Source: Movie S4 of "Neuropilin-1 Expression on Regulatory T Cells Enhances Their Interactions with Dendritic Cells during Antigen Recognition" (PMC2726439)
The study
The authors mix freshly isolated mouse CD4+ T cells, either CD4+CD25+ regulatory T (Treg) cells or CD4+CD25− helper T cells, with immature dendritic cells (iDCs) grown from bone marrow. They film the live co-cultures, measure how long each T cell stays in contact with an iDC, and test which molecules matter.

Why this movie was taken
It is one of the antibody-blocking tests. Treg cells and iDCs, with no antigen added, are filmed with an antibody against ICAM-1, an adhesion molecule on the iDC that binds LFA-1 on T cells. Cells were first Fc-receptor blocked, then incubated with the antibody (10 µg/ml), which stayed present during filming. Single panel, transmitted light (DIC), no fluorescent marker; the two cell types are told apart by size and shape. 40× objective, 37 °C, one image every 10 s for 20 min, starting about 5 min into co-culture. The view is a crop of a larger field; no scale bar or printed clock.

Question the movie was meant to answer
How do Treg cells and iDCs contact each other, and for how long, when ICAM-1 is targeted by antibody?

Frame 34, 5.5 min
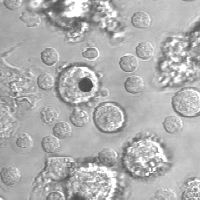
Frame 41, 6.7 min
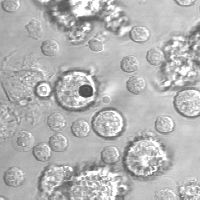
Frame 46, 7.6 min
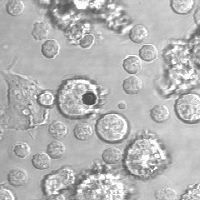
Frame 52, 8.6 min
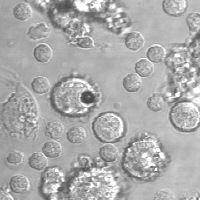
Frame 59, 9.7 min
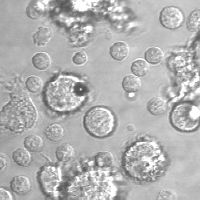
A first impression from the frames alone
A Treg–Treg pair stays together about 8 min, longer than any Treg–iDC contact followed here. Seen: after one Treg cell comes off the veiled iDC at about 4.5 min, it lies against another Treg cell. Centre-to-centre distance stays close to one cell diameter in every sampled frame to about 12.4 min. Meanwhile the pair travels several cell diameters, the line joining the cells rotates, and an iDC dendrite touches the pair and withdraws. A second pair beside the central iDC stays near one diameter, with brief gaps, for about 5 min. Known: T cells carry both LFA-1 and ICAM-1, so the antibody could act on T–T adhesion too. Inference: Treg cells may hold each other by something the antibody does not block, so lost grip on iDCs would not mean lost adhesiveness in general. Shared drift of two loose neighbours is the main alternative, but rotation at nearly constant spacing favours a real attachment. The notes stressed weak T–T contacts and did not count this pair.

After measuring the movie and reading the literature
Two T cells stay together nine minutes
In a film where an antibody loosens regulatory T cells from dendritic cells, one pair of T cells out of thirteen that came close stays in contact for nearly nine minutes, but a similar pair appears in a film without the antibody, so this does not reveal a special antibody-resistant grip.

Regulatory T cells in this film are round and mostly passive; dendritic cells probe and push them. The first reader noticed two T cells that, after meeting at one dendritic cell, stayed together for about eight minutes with anti-ICAM-1 present.

The pair is real. Both cells are at the veiled dendritic cell early on, side by side from about frame 24-25, and still touching as they leave the crop at about frame 76, so about 8.7 min is a minimum. Their centres stay 16.9 px apart with a spread of 0.7 px over frames 25-61, while single cells move about 2.3 px per frame; their steps go together and those of neighbours do not. The axis turns without a break or visible partner swap, even when a dendrite reaches them. Drift models, including ones that damp motion at contact, rarely or never keep two cells together this long. They are not corrected for choosing the longest pair.

The counts speak against a broad claim. Of 13 pairs that came into contact range in this movie, only this one held for 20 tracked frames or more. The second pair, L-M, opens repeatedly over about 5.5 min and then parts. So this is one attached pair, not a property of Treg cells under the antibody.

The link to the antibody also fails. In Movie S3, without antibody and with MHC class II-deficient dendritic cells, two T cells stay adjacent for about 7.7 min by eye while moving and rotating; tracking there is too noisy to measure strict contact. In the helper-cell movie 0 of 6 close pairs held, but different density and one crop make this no proper comparison. The Treg cells were purified with anti-CD25, and leftover antibody could bridge two cells; this is untested. The matched control and LFA-1 or CD2 blockade could not be run.

The contrast with dendritic cells is smaller than stated: one T cell overlaps a dendritic cell's rim for about 6.4 min, other such contacts were left unmeasured, and the paper's own Figure 2A leaves roughly 13% of interacting Treg cells above 400 s.

The paper scores only T-dendritic cell contacts in what I read. Homotypic T-cell adhesion is known, and in activated CD8 cells anti-ICAM-1 reduces it. Seen: one lasting pair. Untested: what holds it, and whether ICAM-1 was fully blocked. Best account: an ordinary light attachment, of low interest.

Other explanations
(1) Passive proximity: close-range fluid drag plus shared local flow. For: Th neighbours g-h remain 17-25 px apart for 20 min. Against: other touching pairs share the same drag yet have radial SD 2.08 against 0.83 px, and damped nulls give P(>=51)=0.0008. Probability 0.18. (2) Antibody left from cell sorting: the Treg cells were purified with anti-CD25 (Methods), which could bridge two CD25+ cells. For: would be present in S3 and S4 Treg cells; 0 of 6 Th pairs held. Against: 12 of 13 close pairs do not hold; whether antibody or beads remained on the cells is not stated; never tested. Probability 0.12. (3) The anti-ICAM-1 itself bridges two T cells. For: continuously present. Against: similar pair without it. Probability 0.06. (4) Antibody-resistant Treg-Treg bond with its own biology (CD2, Nrp-1; both expressed, Fig 4A). Against: no molecular test, no enrichment under antibody. Probability 0.08. (5) Uncleaved doublet or sister cells. Against: A and B lie apart at frames 19-20 before pairing. Probability 0.03. Remainder: other or undecided.

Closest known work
Nearest opened: PMC6143661 (passages). Same: homotypic T-T adhesion, anti-ICAM-1 at 10 ug/ml in vitro. Differs: activated CD8+ cells read at 24-48 h, where anti-ICAM-1 or anti-LFA-1 reduces clusters. It also calls LFA-1 homotypic clustering a hallmark of T-cell activation. Left as new: only one observed unbroken pair of fresh CD4+CD25+ cells, at least 8.7 min, with anti-ICAM-1 present. Abstract only, not opened: PMC5501581 (CD8 cells bind CD4 cells in spleen), PMC2359761 (HIV transfer between CD4 cells without LFA-1/ICAM-1), PMC6682365 (fewer stable T-DC contacts without DC ICAMs). No paper found on Treg-Treg pair lifetimes under anti-ICAM-1 in six searches, which cover titles and abstracts only.

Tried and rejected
Single-cell tracker merged A and B before frame 23 and after 72; replaced by joint tracking with an exclusion zone and by-eye reading at the edge. First seed set for other cells in the main movie was misplaced by the panel title and discarded, redone in a check. Duplicated frames: rejected. Partner swap at frames 61-63: positions continuous frame by frame, none seen, though 10 s sampling cannot fully exclude it. Th pair g-h looked like a 20-min contact by eye; tracking shows mostly 20-24 px, rejected as steady contact. Fluid drag at contact: tested by nulls with touching-pair steps and damped radial motion; made the dwell rarer or left it rare, but the damping factor is chosen, not measured.

